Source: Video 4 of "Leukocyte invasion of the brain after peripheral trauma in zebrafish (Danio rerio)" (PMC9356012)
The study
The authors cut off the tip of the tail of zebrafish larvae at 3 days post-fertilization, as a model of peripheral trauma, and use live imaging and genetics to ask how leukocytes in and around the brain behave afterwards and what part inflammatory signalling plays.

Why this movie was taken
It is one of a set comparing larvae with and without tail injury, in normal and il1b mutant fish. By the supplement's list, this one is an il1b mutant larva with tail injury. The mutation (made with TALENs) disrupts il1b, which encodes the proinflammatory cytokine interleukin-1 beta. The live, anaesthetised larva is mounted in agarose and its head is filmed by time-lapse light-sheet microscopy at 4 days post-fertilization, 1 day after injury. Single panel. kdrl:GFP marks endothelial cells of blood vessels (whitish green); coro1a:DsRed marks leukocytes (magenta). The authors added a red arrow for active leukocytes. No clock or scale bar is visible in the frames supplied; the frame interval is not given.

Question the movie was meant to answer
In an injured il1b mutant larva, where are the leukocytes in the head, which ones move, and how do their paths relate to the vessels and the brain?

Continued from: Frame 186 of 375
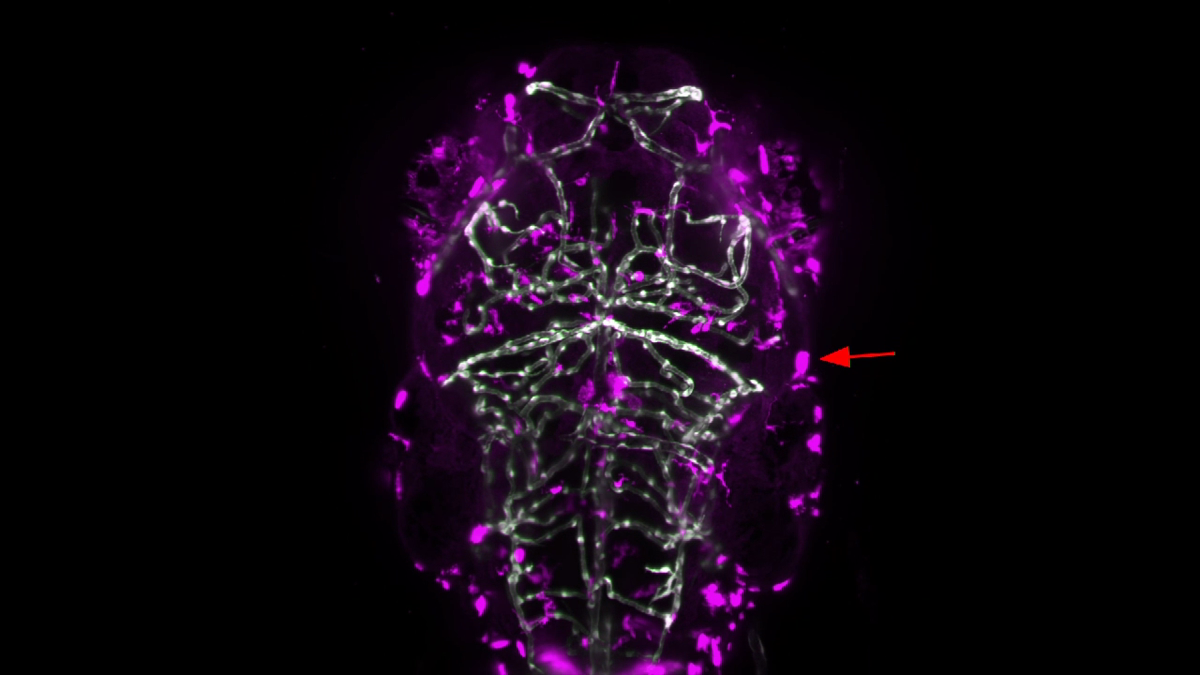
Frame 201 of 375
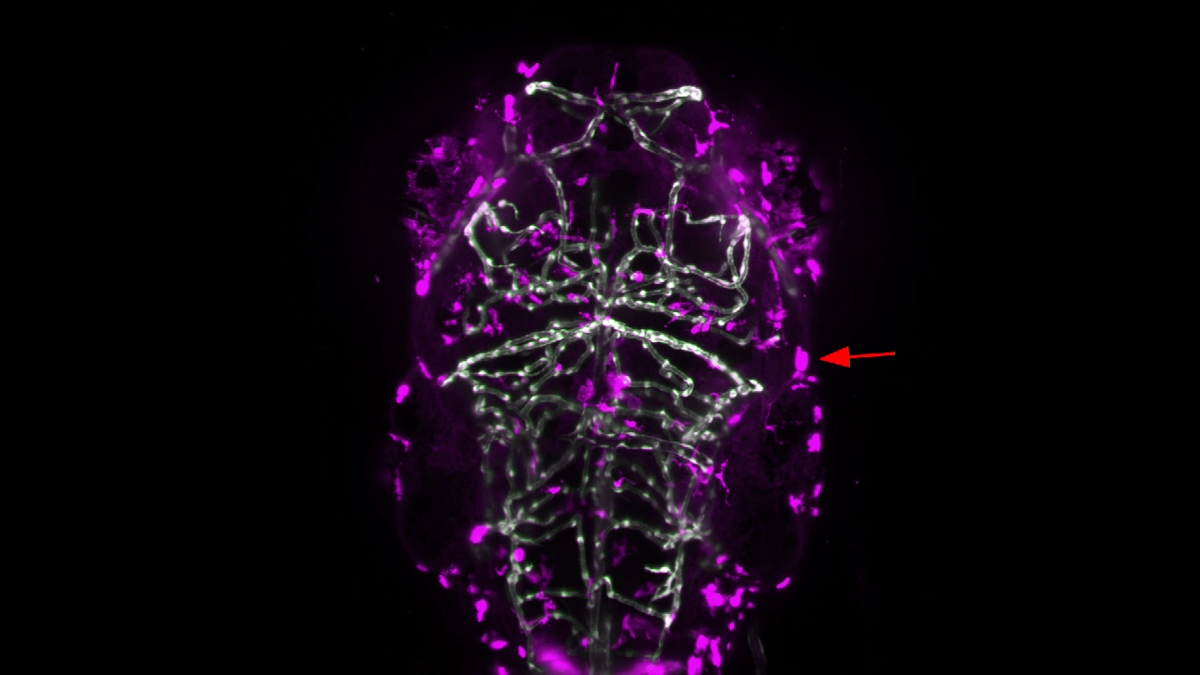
Without il1b, the rod-shaped leukocyte in front of the eye on the arrowed side converts its stretch into travel. Over two steps it shifts tailward by about half its length: first as a full-length rod, then shortening as its rear comes in. The nearby vessels stay fixed. Extension followed by rear retraction is what a crawling cycle should produce, probably with actin pushing the front and myosin pulling the rear.

The arrowed leukocyte sends a small knob out of its snoutward end and edges very slightly that way, which supports reading its earlier snoutward taper as a weak protrusion. On the opposite flank, the leukocyte that had shortened rounds up, grows a small side bulge and also slips snoutward. Peripheral cells therefore share no common direction, which fits local patrolling better than recruitment toward one source.

In the midbrain opposite the arrow, the two-lobed microglia-like outline separates. One body stays near the vessels closer to the midline, while a dimmer one lies tailward of the starting place, so either two cells have parted or one has drawn out a thin link. The looped probable microglia keeps its outline, the midline cluster stays put, and no leukocyte visibly enters the brain.

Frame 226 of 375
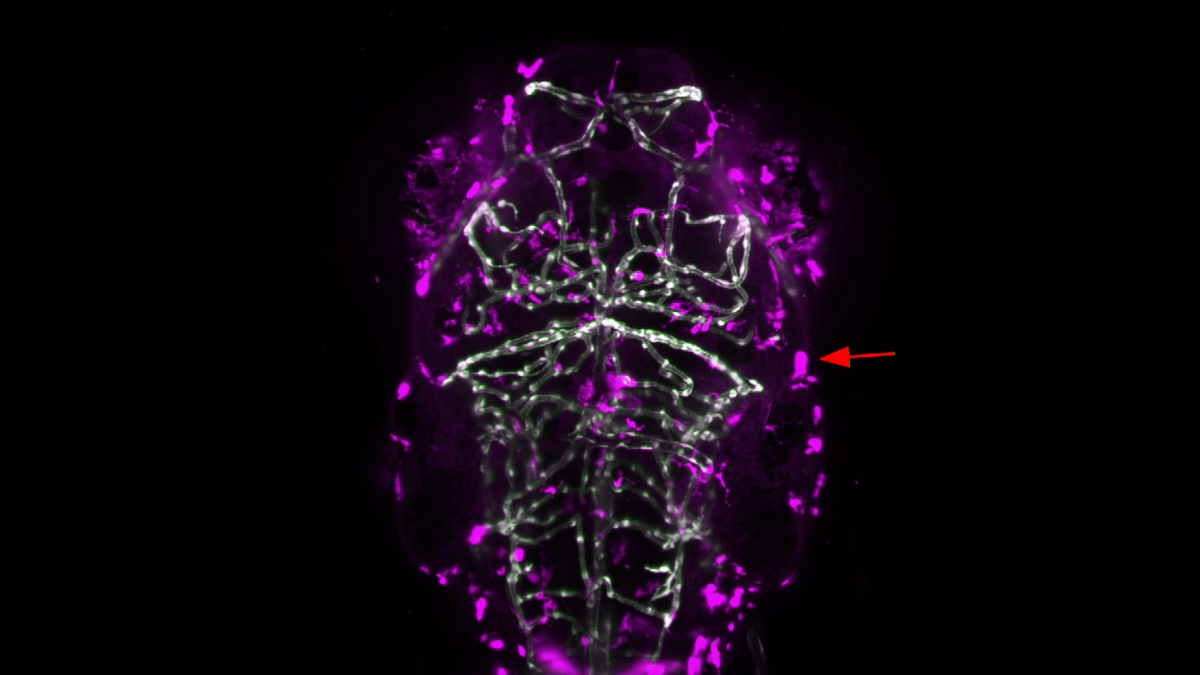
A leukocyte begins to emerge from the midline hindbrain cluster without il1b: a blunt tip pushes outward on the arrowed side, along the line of a vessel running across the hindbrain. It may be a cell leaving the cluster along the vessel or inside it, or a member stretching; projection does not yet separate these.

The arrowed leukocyte withdraws its snoutward knob, broadens tailward and slips back slightly, closer to the neighbour behind it. Probably competing protrusions keep redistributing cytoplasm without either end becoming a lasting front. On the flank behind it, the compact leukocyte becomes irregular, and a second slender cell stretches snoutward from the same place beside the ear region as the first, so that route is used more than once. The short rod behind the ear region fades and draws back outward.

At the front of the head on the arrowed side, the branched leukocyte pulls in its outward arms and lengthens until its outline meets the neighbouring body, consistent with a change from probing to movement along one axis. The crawling rod in front of the eye shortens into an irregular body with little further travel. The looped probable microglia stays, the vessels are unchanged, and no leukocyte visibly enters the brain.

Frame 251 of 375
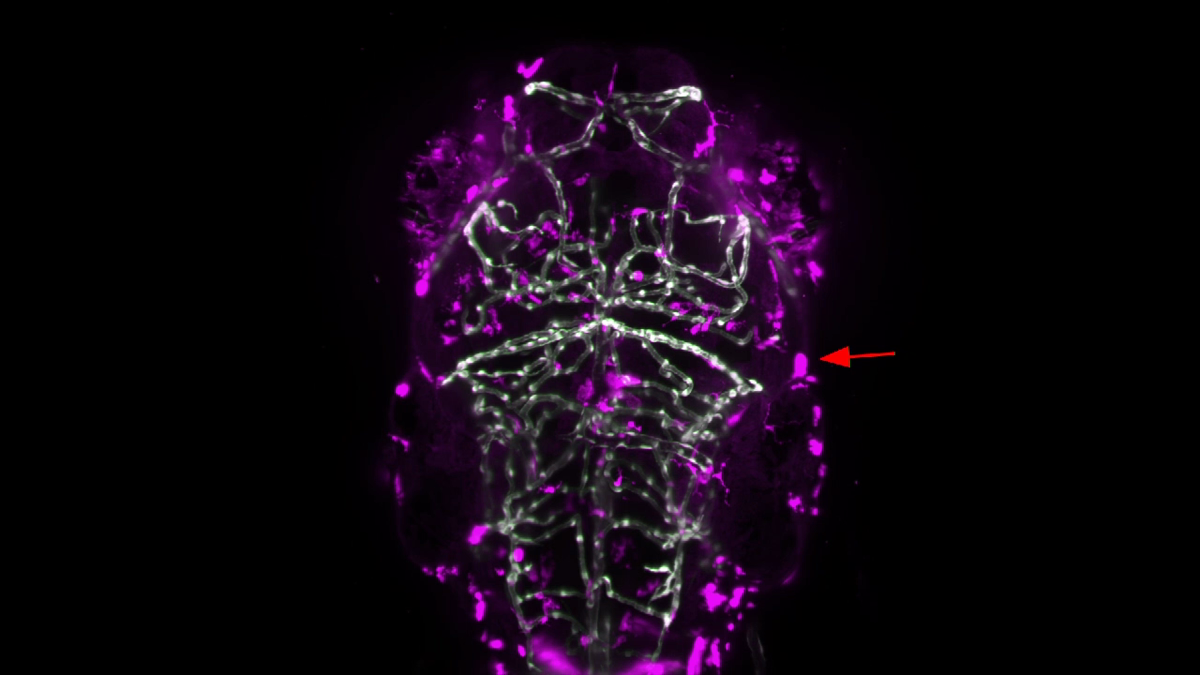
Without il1b, the leukocyte emerging from the midline hindbrain cluster keeps extending: its tip moves further outward along the same transverse vessel, while its rear is still continuous with the cluster. Directed extension along a vessel makes crawling a better explanation than local swelling, though its depth is unresolved. On the arrowed flank, the second slender cell separates from its remnant beside the ear region and heads snoutward, repeating the first one's path.

At the front of the head on the arrowed side, the branched part thickens and runs almost unbroken into the neighbouring body beside the foremost vessel, forming one long, angled column. These bodies stayed apart for most of the movie so far, so two cells meeting or overlapping is the simpler reading, although a stretched cell with a once-invisible link would look the same.

Elsewhere in the periphery, several cells round up. On the opposite side, an oval flank leukocyte becomes more compact, and the cell in front of the arrowed-side eye broadens without resuming its crawl. Cortical contraction after probing would explain this. The arrowed leukocyte keeps its column shape and broad tailward base and barely advances, so its pause continues. No leukocyte visibly enters the brain from outside.

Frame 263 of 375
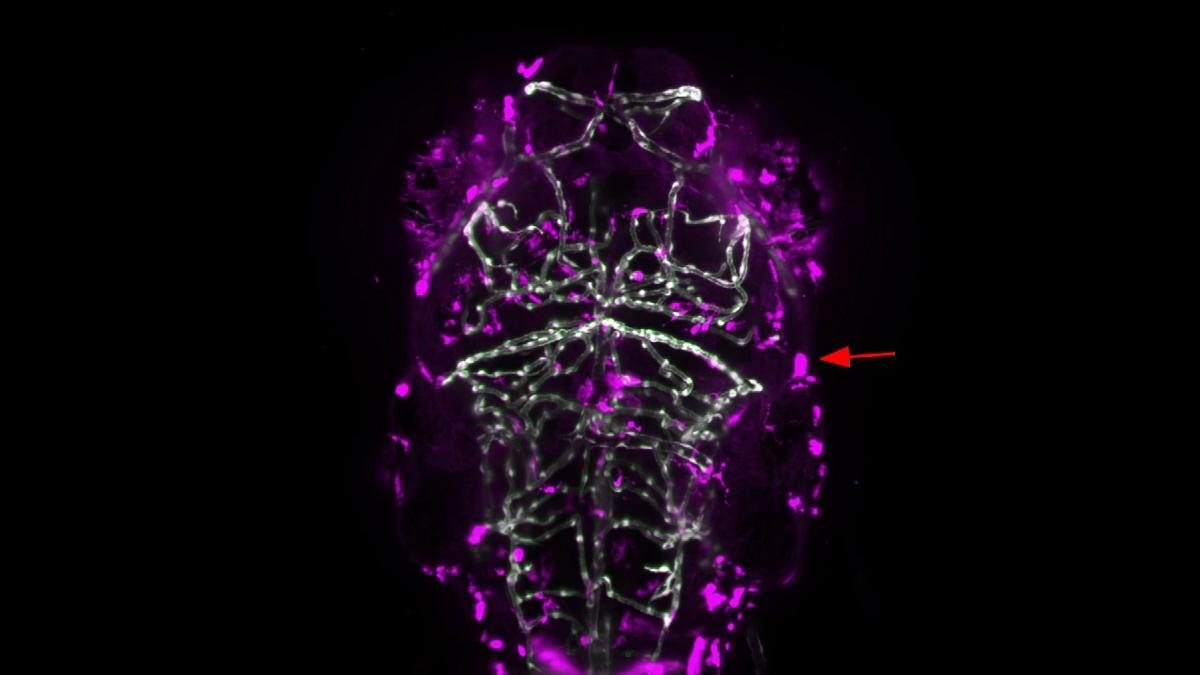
The leukocytes show no visible change over this interval: the arrowed cell keeps its column shape and broad tailward base, and the long angled column beside the foremost vessel, the possible microglia and the midline cluster are all as before. Even the fine processes match, which live leukocytes rarely hold, so these frames probably repeat one recorded time point. The stillness therefore should not be read as a longer pause by the arrowed cell or as an effect of losing il1b. It also leaves open whether the angled column is one stretched cell or two touching cells.

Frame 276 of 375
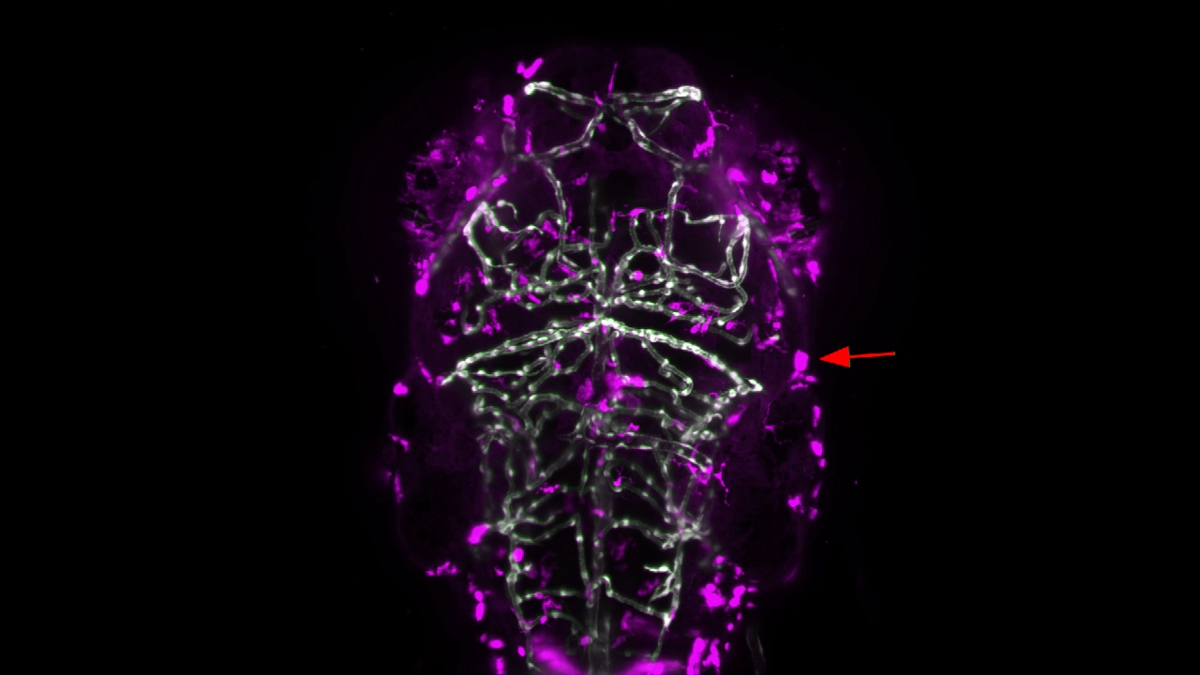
The leukocyte emerging from the midline hindbrain cluster continues outward without il1b, and most of its elongated body now lies beyond the cluster along the transverse vessel. On the arrowed flank, the second slender cell reaches the rear of the larger flank cell, as the first had done. Sustained movement therefore still occurs in this mutant, both at the periphery and within the hindbrain outline.

The arrowed leukocyte shifts its mass back toward the snout. Its broad tailward base pulls in while the snoutward part widens, making the body squarer and opening a small gap from the neighbour behind it. Rear contraction driving cytoplasm forward would explain this, but the centre moves only a small fraction of a cell length, so it is another reversal rather than sustained migration.

At the front of the head on the same side, the long column has a thin, branched part toward the snout and a stouter body toward the eye, as if mass were passing eyeward; two apposed cells drawing along each other would look the same. Across the head, the compact leukocyte beside the foremost vessel shortens by withdrawing its tailward end. Some possible microglia in the midbrain rearrange their fine outlines, and no leukocyte visibly enters the brain from outside.

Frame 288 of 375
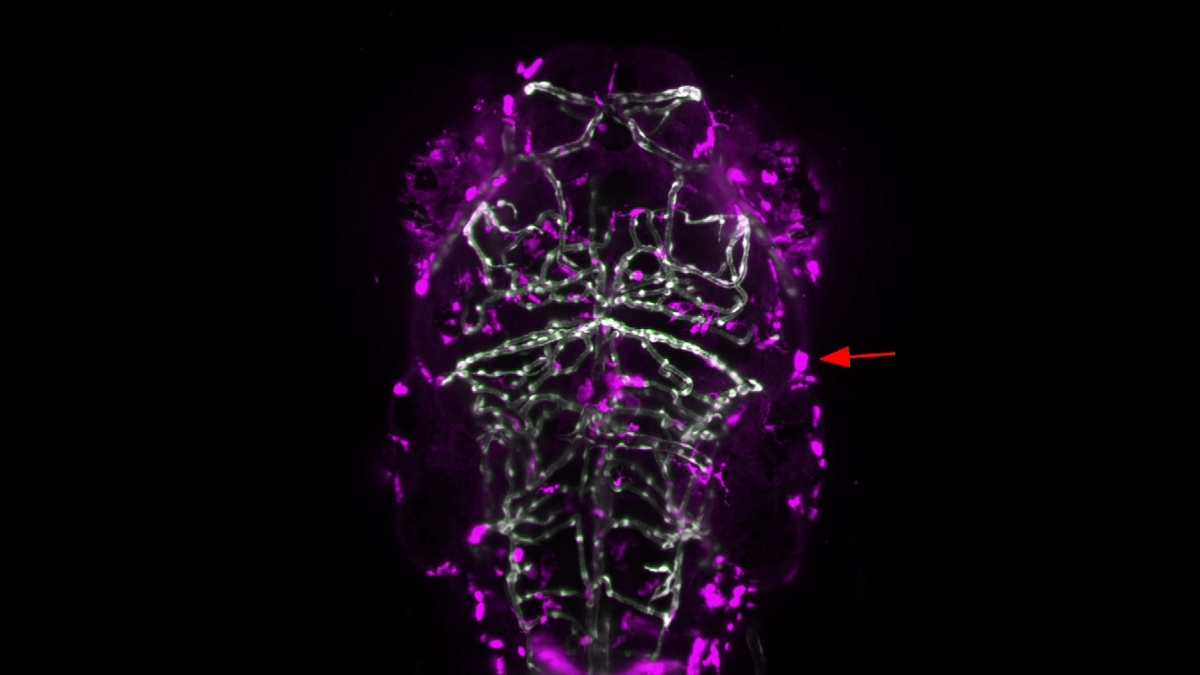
The leukocytes show no visible change over this interval. The arrowed cell keeps its shorter, squarer body and the small gap from the neighbour behind it, and the thin, branched part and stouter body at the front of the head keep their narrow link. Even the finest arms of the possible microglia match, so, as in the earlier still stretch, these frames probably repeat one recorded time point.

The stillness therefore says nothing about whether the arrowed cell's latest snoutward shift will hold, or whether the narrow link joins one cell or separates two. It should not be counted as a pause in migration or as an effect of losing il1b.

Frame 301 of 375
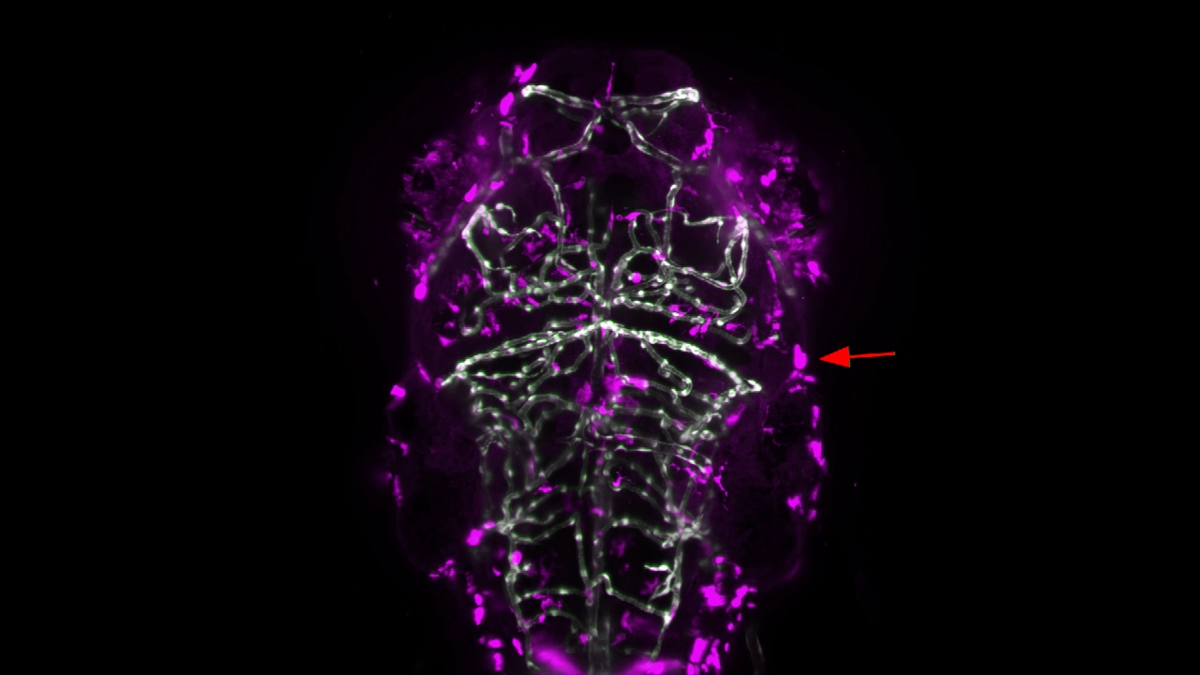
Without il1b, the arrowed leukocyte continues to redistribute toward the snout. Its body narrows and draws out into a snoutward taper, while the tailward end pulls in and a gap opens from the neighbour behind it. The centre shifts by about a fifth of a cell length. A new protrusion probably extended as the cortex tightened around the rest, so the latest snoutward shift has not reversed. The change comes mostly in one late step, when the head also changes pose slightly, so small outline changes here are less secure.

On the flank behind it, the second slender cell merges in outline with the larger cell ahead, which now looks drawn out toward it. In the hindbrain, the body leaving the midline cluster extends further along the transverse vessel, with only a narrow connection behind it.

At the front of the head on the opposite side, the leukocyte nearest the snout straightens into a slanting body, while the compact one behind it becomes a tilted oval. Both stay beside the foremost vessel. Among the midbrain vessels, a probable microglia near the midline on the arrowed side shows a process with a small rounded tip while its body stays put. This could be a phagocytic cup or simply a probing branch. No leukocyte visibly enters the brain from outside.

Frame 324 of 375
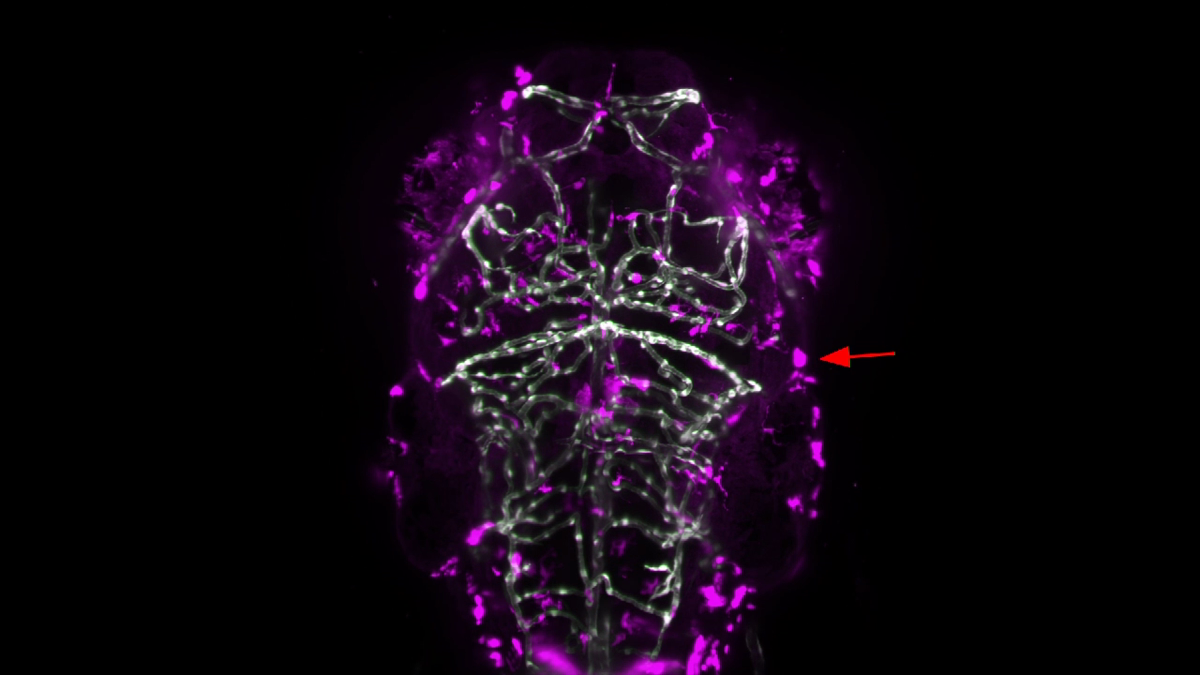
The body leaving the midline hindbrain cluster now stands apart from it: a gap opens behind it, and it lies as a separate elongated leukocyte along the transverse vessel. Without il1b a leukocyte can therefore still leave this group and follow a vessel's line, on its surface or inside it.

Where the forebrain vessels meet at the midline, a curved leukocyte profile appears in one step and fits along the vessel junction, and a small profile lies between the walls of a vessel on the arrowed side. Sudden appearance within vessel outlines is probably leukocytes arriving in the bloodstream and lodging briefly, although a cell crawling along the outer wall remains possible. Neither shows entry into the brain.

The arrowed leukocyte again fails to turn a protrusion into travel: its snoutward taper pulls back and the body becomes short and rounded, with its centre almost unmoved. At the front of the head on the opposite side, the leukocyte nearest the snout contracts into a lobed body, and the oval behind it broadens. On the arrowed side, the stout body gathers into a thick hook and separates from the thin branched part, which has little mass left; the eyeward body is larger than before they met. The round-tipped process of the probable midbrain microglia persists.

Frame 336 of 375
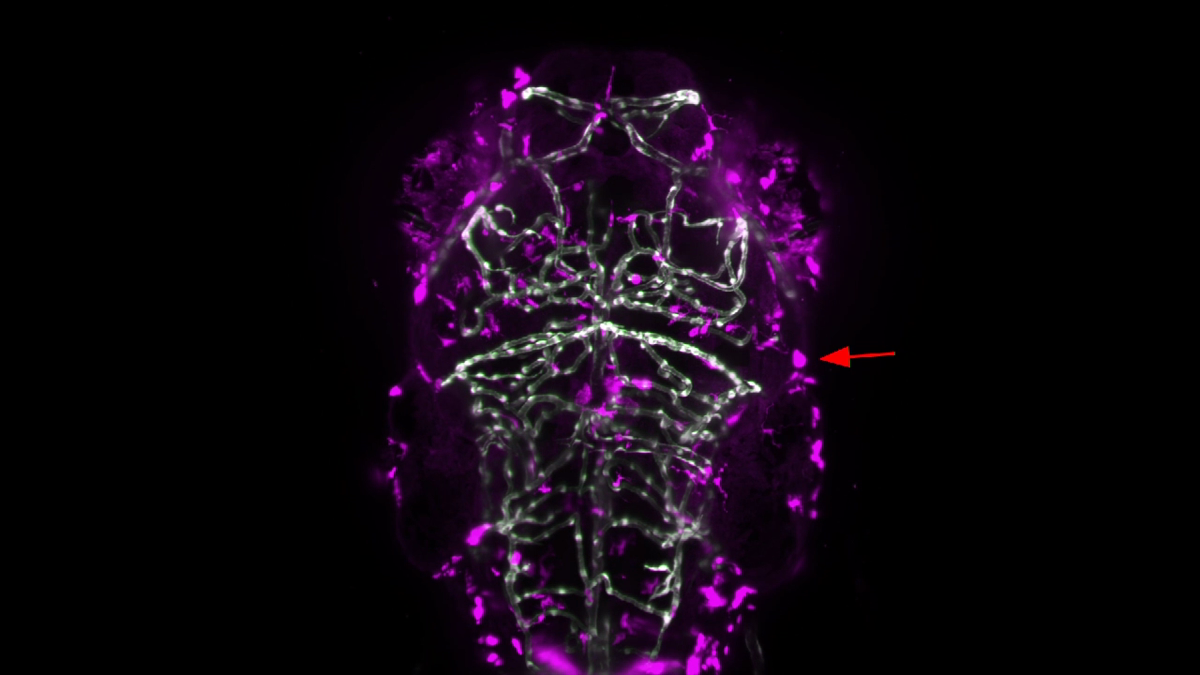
Without il1b, leukocytes at the front of the head still remodel their edges at fixed sites. On the side opposite the arrow, the lobed cell nearest the snout opens a notch, and the oval behind it becomes a wedge with a broad, uneven snoutward edge. Both stay beside the foremost vessel, so this is probably local actin-driven probing rather than migration. On the arrowed side, the thick hook becomes slimmer and more broken in outline, suggesting that its gathering was temporary; its lower fragments could be thinly linked parts of one cell or separate neighbours.

The arrowed leukocyte stays compact with almost no displacement. The curved profile at the forebrain vessel junction keeps the same shape and place along the vessel, so if it came in with the blood it is holding there rather than flowing past; the small profile inside the other vessel is gone, as expected for a cell carried on. In the hindbrain, the leukocyte that left the midline cluster edges a little further outward along its vessel. No leukocyte visibly enters the brain from outside. These changes come in one early step; the later stillness probably repeats one recorded time point, so it is not a pause.

